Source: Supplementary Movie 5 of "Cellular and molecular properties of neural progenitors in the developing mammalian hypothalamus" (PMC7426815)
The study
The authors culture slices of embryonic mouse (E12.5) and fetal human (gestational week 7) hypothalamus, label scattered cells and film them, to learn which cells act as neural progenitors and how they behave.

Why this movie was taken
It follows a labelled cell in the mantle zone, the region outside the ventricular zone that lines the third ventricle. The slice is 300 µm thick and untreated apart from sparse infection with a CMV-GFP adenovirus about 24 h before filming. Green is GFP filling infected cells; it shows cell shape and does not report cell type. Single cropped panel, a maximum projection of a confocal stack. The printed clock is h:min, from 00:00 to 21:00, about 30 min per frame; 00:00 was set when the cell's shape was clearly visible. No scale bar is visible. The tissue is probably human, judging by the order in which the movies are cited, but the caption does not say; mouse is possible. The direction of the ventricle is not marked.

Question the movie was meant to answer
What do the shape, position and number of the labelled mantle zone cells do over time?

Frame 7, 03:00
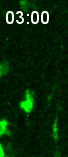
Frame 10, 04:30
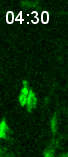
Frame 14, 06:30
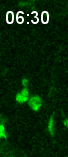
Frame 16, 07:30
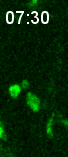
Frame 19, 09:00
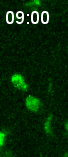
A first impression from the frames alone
A daughter appears to shed the end of its inherited process about three hours after division. Seen: a stub stays on the contracted mother and passes to one daughter. Its tip becomes a knob (06:00-06:30), the neck disappears by 07:00, and the soma then moves off while the knob stays nearly still. Known: newborn neurons in chick spinal cord shed their apical tip by actomyosin-driven abscission as they leave the ventricle. Inference: a similar process-shedding step might occur in the mantle, far from the lumen, and might free the daughter to repolarise, since its first burst of movement follows directly. The shed piece looks large, about a fifth of a daughter's GFP according to the notes. A thin unseen thread or an overlapping small cell remains possible.

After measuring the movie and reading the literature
A process tip may break off one daughter
In one filmed division in human fetal hypothalamus, the blob at the end of the stub kept by one daughter parted from it, touched both daughters again, and ended the movie far from both and fading; a cut-off piece of cell is the likeliest reading, but a fine connecting thread could not be excluded.

One division was seen, with no clear repeat in five other movies. The tests that would settle it, the original z-stack, a nuclear marker and faster imaging, cannot be run from this file.

A mantle-zone progenitor in human fetal hypothalamus (the cell of Fig. 2h) draws in a swollen end by 03:00, leaving a stub, and divides around 04:00. The upper daughter keeps the stub and its tip rounds into a knob. The knob is the cell's own material: its site is empty in frames 7-8 and fills from frame 10 in continuity with the cell, and total GFP hardly changes at the split. At 07:00 the straight-line neck falls from 40 to background. The first reader saw this correctly, and the estimate of a fifth of a daughter's GFP holds (0.19).

The rest of the reading does not hold as written. The clean gap lasts one frame, with a residual link of 10 against a background maximum of 8.5, and the link is 50 again at 07:30. The soma's large step brings it nearer to the knob, from 18.3 to 11.1 px, so it is not moving off. The two are joined in projection until 09:30. The knob then parts gradually, touches the sister cell around 10:30-12:30, and is clear of both only at 14:00; it meets the sister again around 15:30-16:30. It ends 41.5 and 31.3 px from the two daughters, having lost 42% of its GFP against 18% and 8%. That suits a piece without a nucleus, but focus and bleaching were not controlled. A thread half as bright as the last neck would be seen only 58% of the time.

I put a detached piece by late in the movie at 0.55, an unseen thread at 0.25, stress blebbing at 0.15 and overlap at 0.05. Complete severing at 07:00 is about 0.35. Mechanism, absence of a nucleus and any effect on the daughter are untested.

The nearest work opened is apical abscission in chick neural tube. Here the stub probably points away from the ventricle, so the side differs, and no cilium, junction or myosin was imaged. Retraction and inherited fibres with varicosities are known in human progenitors. The authors' Fig. 2h shows the small body at 11:30 without marking it, and the passages read do not mention it. This is a suggestive single case, worth filming again every 2-5 min.

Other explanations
1. A varicosity joined by an unseen thread to the upper, later the lower, daughter: about 0.25. FOR: the 10 at 07:00; the soma closing on the knob, as in translocation along a thin process; recontacts; a thread at about half the neck's brightness escapes detection often. AGAINST: both links at background at 14:00; late distances above 30 px. Step correlations of the knob with the daughters, 0.22 and 0.10 in frames 21-43, neither show nor exclude a tether.
2. Blebbing or fragmentation of stressed, virus-infected cells in culture: about 0.15 as a separate reading. FOR: the daughters stay mostly round and without long processes. AGAINST: they keep 82% and 92% of their GFP and do not break up. No death marker; it could also cause the best explanation.
3. A separate small cell or debris at another depth: about 0.05. AGAINST: empty site in frames 7-8, continuity in frames 10-14, conserved total. Entry from outside the stack cannot be tested.
4. Splice or noise artefact: below 0.02; the knob is found by hand in every frame 15-43 and no frames repeat.
5. Midbody: very unlikely; the knob forms on the far end of the stub, not between the daughters.

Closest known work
Nearest opened: PMC5653239 (Kasioulis 2017). Newborn neurons in chick neural tube shed an apical tip by actomyosin abscission. Same: a process tip comes off and a particle is left. Differs: ventricular side, junctional and ciliary membrane, mechanism tested. Left as new: a possible tip loss in the mantle zone, probably on the side away from the ventricle, about three hours after division, n=1, mechanism unknown.
PMC5290330 (opened): human neuroepithelial cells retract basal processes in mitosis and regrow them; radial glia keep thinned fibres with varicosities, inherited by one daughter. Supports rival 1; no tip loss in the passages read.
PMC7892903 (review, opened): apical abscission leaving the cilium not reported in developing mouse brain.
PMC4066580 (Das and Storey 2014): not openable; known through the two papers citing it.
PMC4551859 (midbody release) and PMC11776279 (large vesicles from retracting extremities of rounding cancer cells): search results only.

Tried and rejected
Claim that the soma moves off and leaves the knob: rejected, distance falls from 18.3 to 7.4 px. Tether by step correlation: weak (-0.34 to 0.35), uninformative; a bright passing cell spoils the spindle track in frames 26-31. Thread search with planted controls: gives the detection limit, does not exclude a fine thread. Separate cell: empty site in frames 7-8. Repeat in Movies 3, 4, 6: one ambiguous case. Pixel size not calibrated, so no micrometre values. One script failed midway; the missing part was rerun. Searches for neural-crest fragments and basal abscission: no match. Not run, calls spent: path test after frame 29, focus control for fading, full viewing of Movies 7 and 8.

